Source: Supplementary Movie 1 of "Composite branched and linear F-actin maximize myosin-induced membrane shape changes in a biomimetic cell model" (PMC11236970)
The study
The authors seal purified actin, skeletal muscle myosin II and actin-binding proteins inside giant lipid vesicles (liposomes), a cell-free model of the cell cortex. They switch myosin on with light and ask how actin network architecture affects force generation and membrane shape.

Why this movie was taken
It tests the light-activation system at different myosin doses. Myosin was held inactive with blebbistatin while actin polymerised in the dark for more than 10 min; then a 405 nm laser, which inactivates blebbistatin, was shone at each frame. Four columns show four liposomes, with 280, 140, 70 and 0 nM myosin; the columns are not labelled, so their left-to-right order is unsure. The rows are also unlabelled: by comparison with the paper's figure, the top is probably rhodamine-actin and the bottom the fluorescent lipid membrane, both greyscale, in the mid-plane. Spinning-disk confocal, one frame every 6 s, 00:00 to 02:00 (min:s, printed). Scale bar 10 µm.

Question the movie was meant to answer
Does the actin network inside the liposome change during 405 nm illumination, and does this depend on myosin concentration?

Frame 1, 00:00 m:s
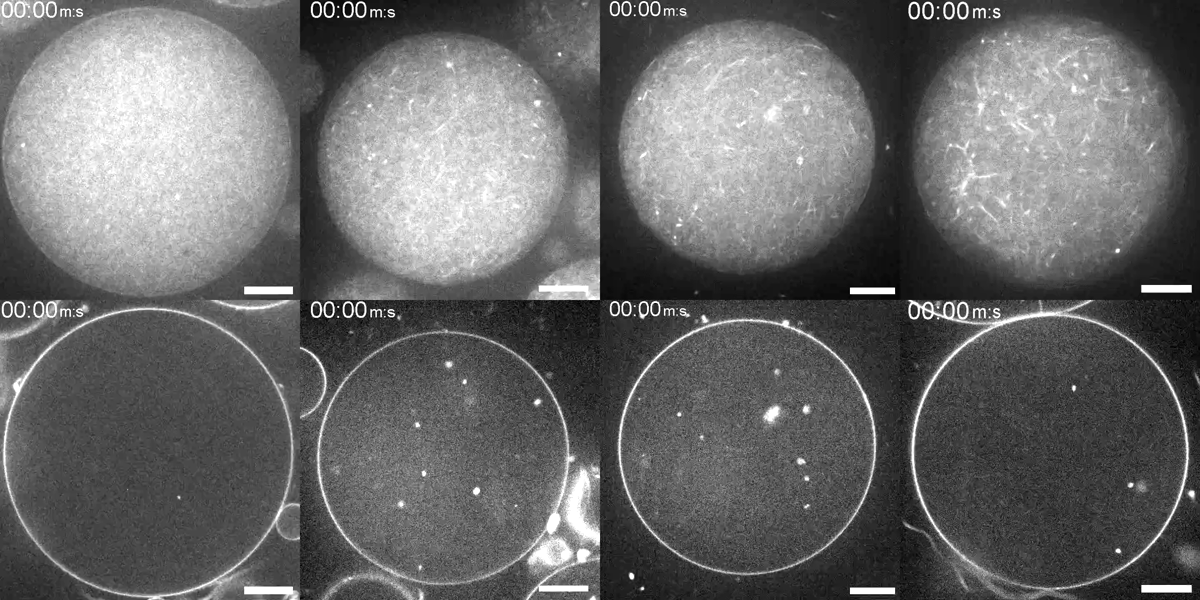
Each liposome is a stripped-down cell cortex: actin filaments, skeletal myosin II and actin-binding proteins enclosed by a lipid bilayer. Active myosin II assembles into bipolar filaments whose heads use ATP to pull on actin filaments; if the network is connected enough to transmit that pull, it can contract, and if it is also coupled to the membrane, it can deform it. Blebbistatin holds the heads in a weakly binding state, and 405 nm light destroys this block, so the experiment asks how much myosin is needed to remodel the network.

At the start, the networks look polymerised but uncontracted. Actin fills all four lumens, with no dense central mass and no strong cortical shell. Architecture already differs: the first liposome holds a fine, nearly even meshwork, while short bundles become more evident toward the fourth, where some join into branched clusters. This may reflect myosin dose, since blocked myosin could still weakly crosslink actin, or simply variation between liposomes, so it cannot settle the column order. Several compact actin-channel spots coincide with lipid puncta in the lumen and are probably lipid-associated aggregates or signal bleed-through rather than contractile foci. The membranes, about 50–60 µm across, are smooth and round, showing no sign of local pulling.

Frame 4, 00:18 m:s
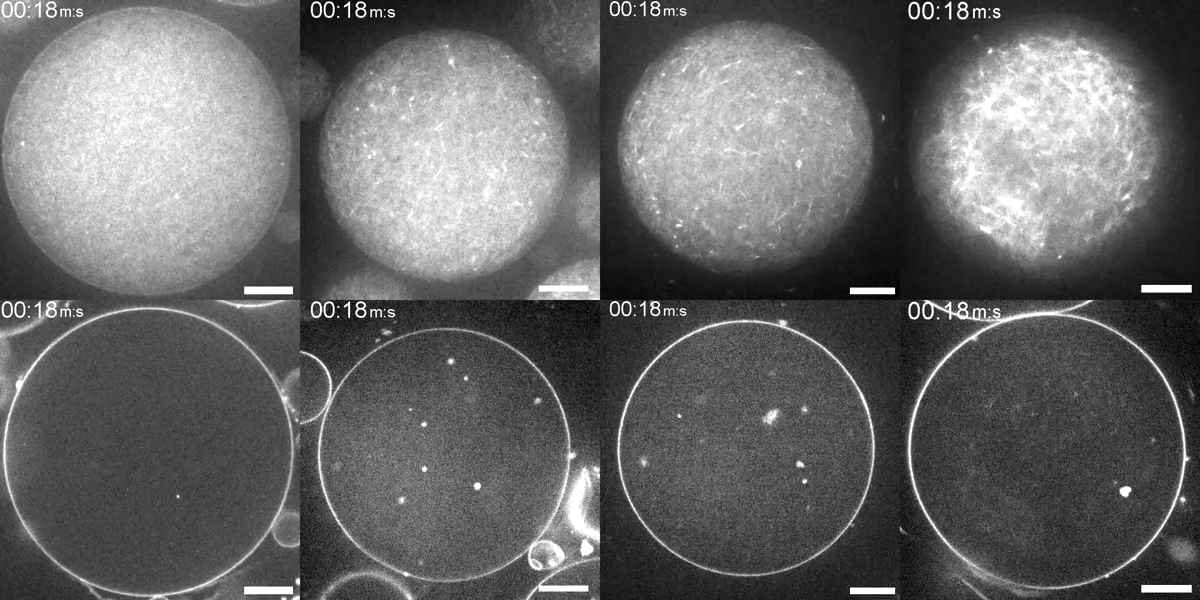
Myosin in the fourth liposome has begun contracting its actin network. After little change at 6 s, bundles crowd together by 12 s, and by 18 s they form a dense, coarse mesh whose features lie about 8% closer together than at the start, with its margin drawn inward and a dimmer, actin-poor rim outside it. Freed from blebbistatin, myosin filaments are probably sliding and gathering bundles within a network connected enough to carry tension across tens of micrometres. The brightening fits actin being packed into less volume, including from above and below the focal plane.

The membrane stays round and does not shrink, so the network appears to be pulling away from it, suggesting that coupling is too weak to transmit much force.

The other three networks still fill their lumens. The third's bundles have drawn together by only about 1% and its edge is just starting to dim; the second has barely moved and the first not at all. All received light, so illumination alone does not explain the contraction. The fourth liposome probably has the most myosin (280 nM), suggesting that dose rises from first to fourth, though the intermediate order remains unproven.

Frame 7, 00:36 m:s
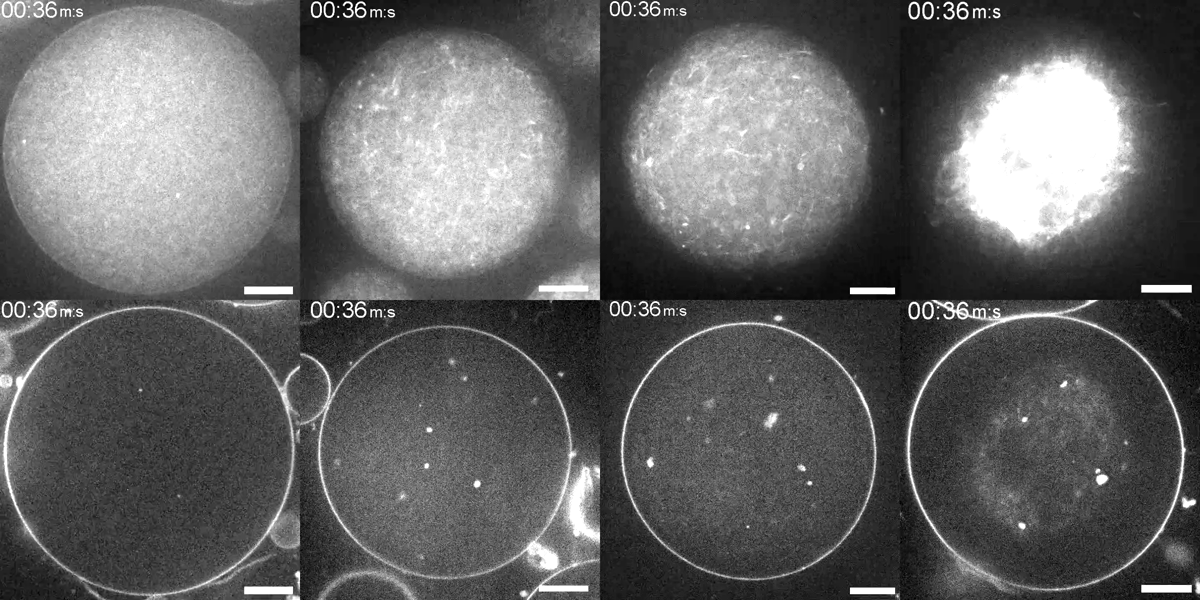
Contraction in the fourth liposome has become global: active myosin has drawn its coarse mesh into one compact mass, its edge narrowing from about 43 to 36 µm across in 18 s. Its margin advances through the interval, first unevenly and then as a whole, so the network must be connected well enough to pull as one body. Actin now saturates the image, so its internal structure is hidden. Bright lipid puncta move inward with the mass, probably because they are trapped in the mesh. The faint lumenal haze in the lipid channel could be carried lipid or actin bleed-through.

The membrane stays round while the actin-free gap widens, strengthening the case for weak coupling. A few strands outlast the retreat, but none dents the bilayer.

Myosin is now shortening the second and third networks too: their features have drawn together by about 3% and 6% since the start, their bundles look coarser and a dim rim is opening beneath each membrane. The first shows no such movement. This graded, staggered response fits myosin dose rising from first to fourth, with the first probably myosin-free.

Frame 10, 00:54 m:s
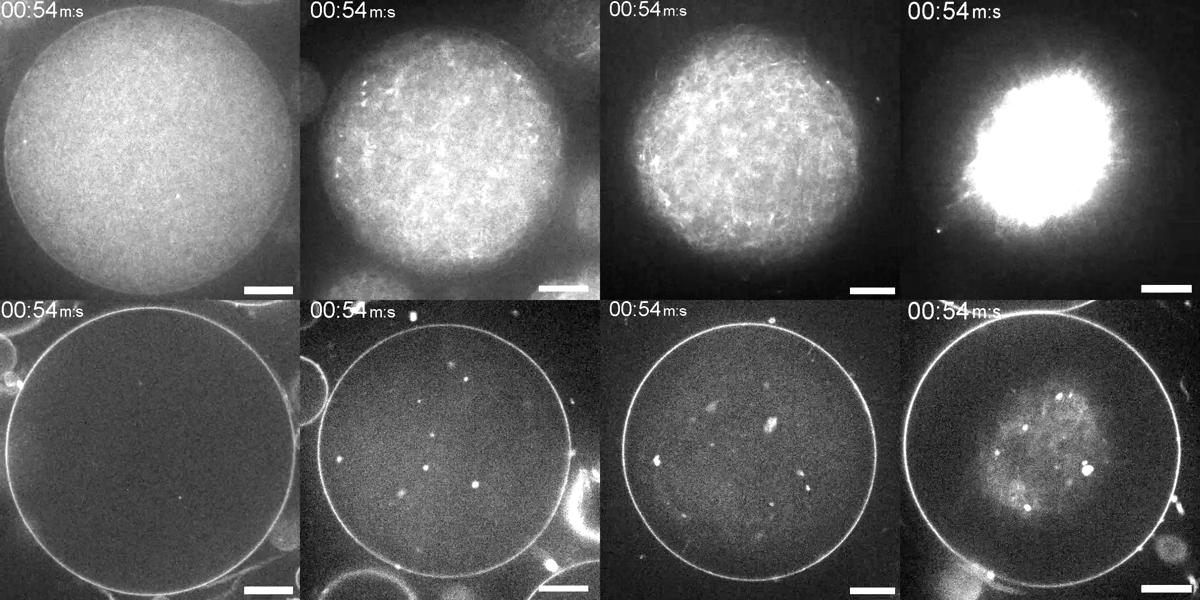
Myosin in the fourth liposome is still compacting actin, from about 36 to 29 µm across, but its pace has turned: contraction is fastest up to about 00:42 and then slows. Mechanical resistance from crowded, crosslinked bundles probably increases as the mass condenses, though water squeezing out through a denser mesh could also slow it. The lipid puncta draw closer together, as expected if they are trapped in the mesh.

A fringe of radial strands now surrounds the mass, and one runs toward a bright actin spot that has sat about 1 µm inside the membrane since 00:42. The spot keeps that distance while the mass withdraws, so it may be a rare attachment point. The bilayer remains round there, so any such link transmits too little force to deform it visibly.

Global contraction is now obvious in the third network: its bundles gather into a coarse mesh and its visible outer margin leaves the membrane, narrowing from roughly 54 to 50 µm. The second also contracts as a whole, more slowly: its features are about 6% closer together than at the start and a dim rim shows beneath its membrane. The first is unmoved. Later, slower contraction in the third than the fourth fits an intermediate dose, probably 140 nM.

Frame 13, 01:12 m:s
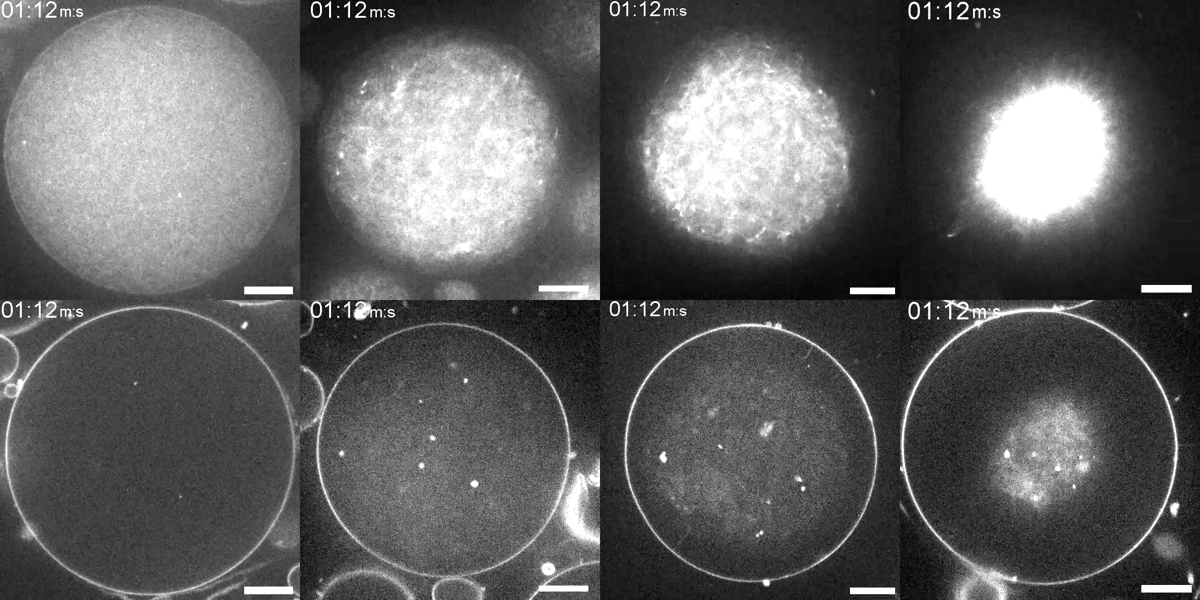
Contraction in the fourth liposome, already past its peak, slows sharply: myosin condenses actin only from about 29 to 27 µm across. This fits growing resistance from a packed mesh; in open actomyosin gels, densification and motor stall also set the contraction time (PMC5067607). Drained ATP could contribute. Its lipid haze brightens as it shrinks, so whether lipid or bleed-through, it follows actin density.

The bright spot that may have been attached leaves the bilayer after 01:00, going from about 1 to 2.5 µm away from it, and becomes a short strand trailing the mass at a steady distance of about 8 µm. The mass starts moving off-centre in the same interval, reaching about 2 µm. If the spot was a link, it probably gave way and is now being towed.

Myosin in the third steadily pulls the network from about 50 to 45 µm, brightening its mesh and leaving loose bundles along a ragged margin. Thin lipid streaks now cross its actin-poor rim: one, about 6 µm long, is clear at 01:00, and shorter ones jut inward elsewhere. They are probably membrane tubes drawn in at sparse attachments. The second shortens steadily, about 3% more, widening its dim rim. The first is unmoved after more than a minute of light, supporting its role as the myosin-free control.

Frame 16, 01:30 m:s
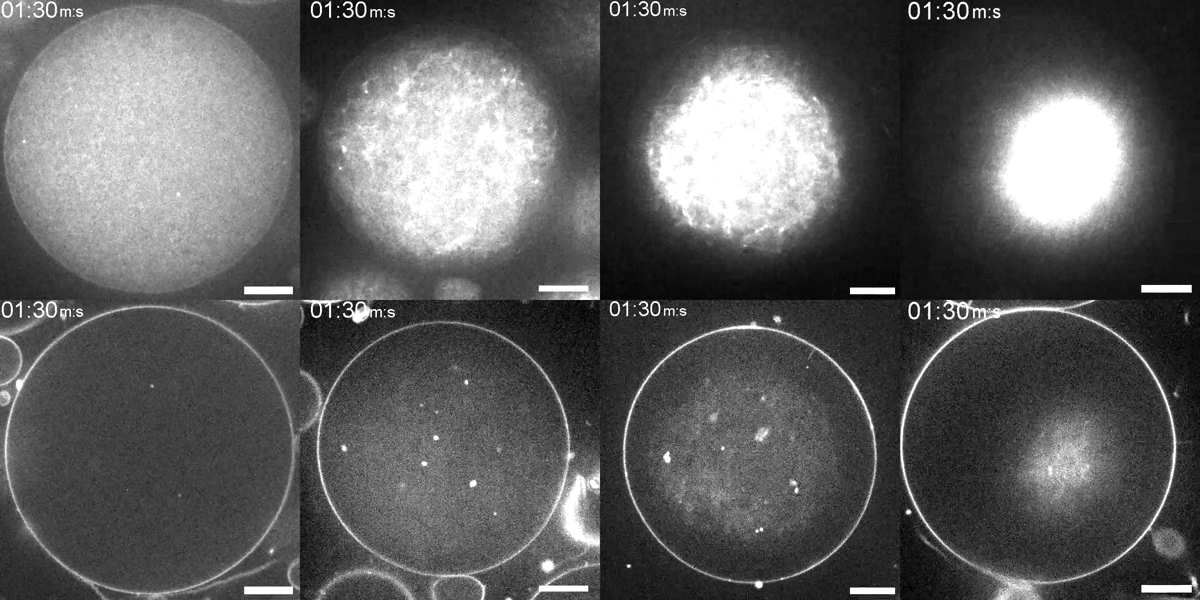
Myosin's visible compaction of the fourth network is nearly finished, with the mass less than about 1 µm narrower. Instead it moves as a body, another 4 µm, reaching about 6 µm off-centre. The suspected attachment strand fades after 01:18 and is gone by 01:30, but the mass moves roughly at right angles to that side rather than straight away from it, so simple recoil from a lost tether is not enough. Pull from links elsewhere, settling or flow could each contribute. In contracting droplets of egg extract, transient attachments to the boundary pull the contraction centre to one side (PMC7173961). Its radial fringe and lipid puncta blur while the membrane stays sharp, so it is probably leaving the focal plane. The dimmer lipid haze therefore need not mean actin is dispersing. The bilayer stays round, again arguing for weak coupling overall.

Myosin in the third still contracts its network, from about 45 to 42 µm, with no clear slowing yet. The second keeps shortening at its own steady pace, about 1% every 6 s, brightening as its dim rim widens. It is now about 12% smaller in linear size than at the start. The first remains uniform after 90 s of light.

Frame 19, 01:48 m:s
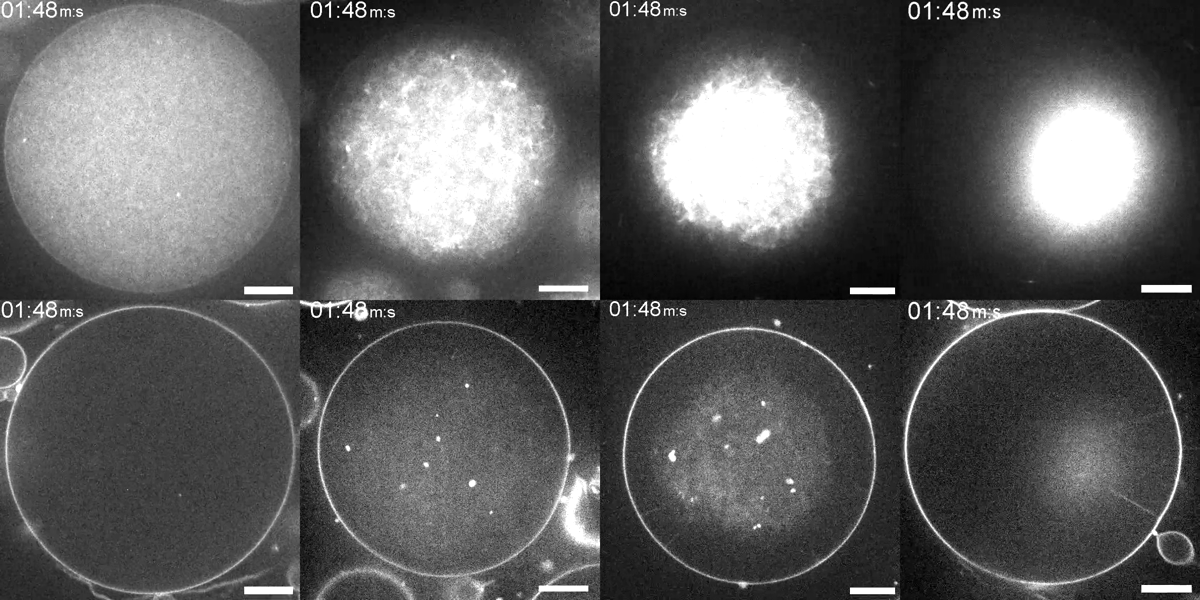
The fourth liposome now shows possible physical links between its contracted network and the bilayer. A clear thin lipid strand and at least one faint one run from near the actin mass to the membrane on the side the mass has drifted toward; the clear strand lies almost exactly along the drift path. No matching actin strands are visible, so these are probably membrane tubes drawn inward through local attachments. The clear strand appears only at 01:48, as a neighbouring small vesicle sharpens into a ring and the whole liposome shifts about 2 µm, so it may have existed earlier and just entered focus. My earlier weak-coupling reading should be narrowed: the bilayer stays round overall, but sparse local attachments persist. Residual tension along them could help explain the off-centre drift, though settling or flow remains possible.

The mass moves another 3 µm relative to its membrane by 01:42, then stops, while barely shrinking.

Myosin narrows the third network more slowly, from about 42 to 40 µm. Two lipid strands reappear across its rim at 01:48, and an actin strand crosses the rim at 01:42, near where a lipid streak stood earlier. The second shortens by about another 3%, without slowing. The first remains uniform.

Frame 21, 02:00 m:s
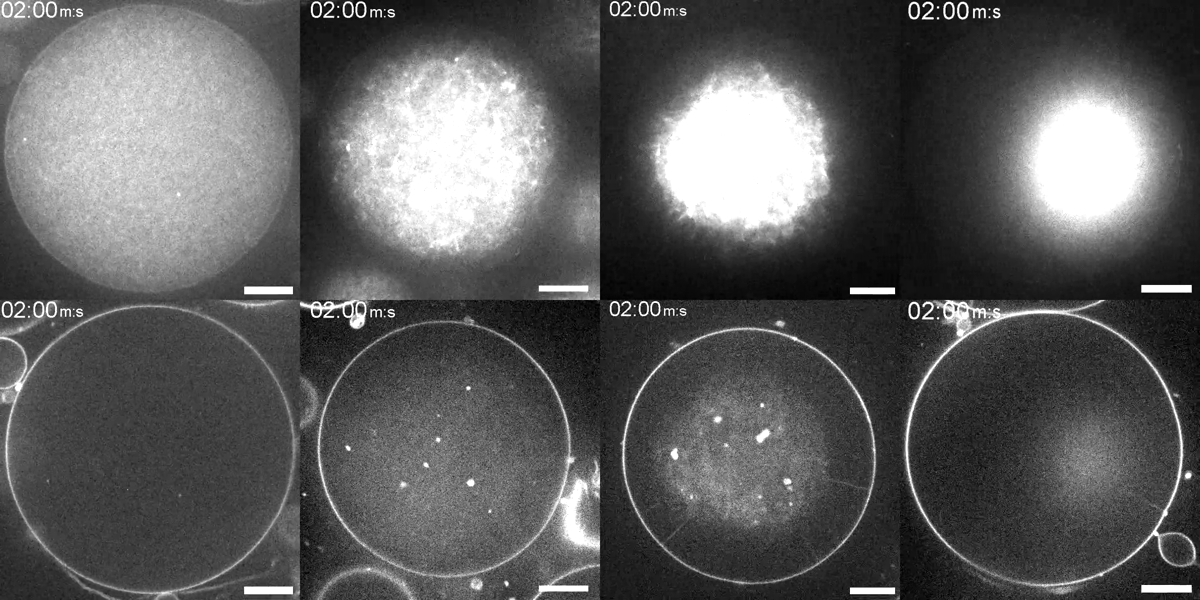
The third network now shows its clearest tethers: while myosin narrows it only from about 40 to 38 µm, two lipid strands already visible at 01:48 sharpen by 01:54, two more join them, and all four persist at 02:00, spanning much of the actin-poor rim. They point roughly radially and none has an obvious actin counterpart, so they are probably membrane tubes pulled from sparse attachments as the network retreats. Drift into focus could also reveal them. The bilayer stays round, so these links deform it only locally.

In the fourth liposome, the clear strand persists at 01:54 but only a short stub remains near the membrane at 02:00. It may have detached or left focus, as the mass stays blurred. The mass no longer drifts, and compaction there has nearly stopped.

The second network is still contracting at an unchanged pace and is now about 16% smaller in linear size than at the start, with a clear dim rim beneath its membrane; it has not reached a plateau. The first remains uniform, dimming slightly without moving, as bleaching would do. After two minutes of light, the graded responses fit myosin-dependent contraction, with 0, 70, 140 and 280 nM the likely order, although that order is inferred from these same responses.

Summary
Each liposome models a cell cortex: myosin II filaments pull on actin inside a lipid bilayer, and 405 nm light inactivates the blebbistatin that restrains them. At 00:00 all four networks fill their lumens. In the fourth liposome, bundles crowd together by 00:12–00:18, then the network contracts globally, fastest around 00:36–00:42, from about 43 to 36 µm by 00:36 and 27 µm by 01:12. It then nearly stalls, drifts about 9 µm off-centre by 01:42 and blurs, probably leaving focus. The third begins slight shortening by 00:18, obvious by 00:54, and reaches about 38 µm by 02:00, slowing late. The second contracts too, slowly but steadily from about 00:30, to about 16% shorter by 02:00 without a plateau; the first stays uniform apart from slight bleaching. Slowing in the fourth probably reflects resistance from packed bundles, though slow water drainage, falling ATP or stalled motors could contribute. The bilayers stay round to within about 0.5 µm, so most actin detaches or was never firmly attached. Thin lipid strands crossing the actin-poor rim of the third from about 01:00, and of the fourth at 01:48, suggest sparse surviving links.

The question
Yes, the actin network changes during illumination, and its response varies strongly between liposomes. At 00:36 the fourth is a compact mass, while the third and second have shortened by about 6% and 3%; at 02:00 all four differ, with the first unmoved. Peak shortening is roughly 1%, 2.5% and 9% per 6 s in the second, third and fourth. Light alone therefore does not cause contraction. The dose dependence is answered only partly: the grading fits 0, 70, 140 and 280 nM from first to fourth, but I inferred that order from the responses themselves. There is one liposome per dose, starting architecture differs, and no myosin-containing liposome is left unilluminated, so the light requirement is not isolated. Saturated, defocused actin makes late sizes approximate.

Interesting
First, roughly radial lipid strands link the bilayer toward the contracted actin in the third (one clear at 01:00, four by 01:54) and in the fourth at 01:48. They are probably membrane tubes held by sparse attachments; moderately sure. The fourth mass starts drifting as a suspected actin attachment comes free, and drifts along the line of its later strand. Boundary attachments pull contracting networks off-centre in egg-extract droplets (PMC7173961). Imaging z-stacks and varying actin–membrane linkers would test whether such links steer the drift.

Second, contraction starts later and runs slower as the response weakens, yet even the second network shortens continuously. Rate, rather than an all-or-none switch, separates the liposomes within two minutes. In planar actomyosin sheets, strain rate rises linearly with myosin density while final strain shows a sharp threshold (PMC5007339). Following the second and third to their plateaus, and varying light dose and crosslinker at fixed myosin, would tell whether a threshold exists here.

Third, bundles increase from first to fourth before contraction begins. Blocked myosin may crosslink actin weakly and so prepare the network; low confidence, since liposomes vary. Many unilluminated liposomes per dose, with labelled myosin, would show whether bundling tracks dose.

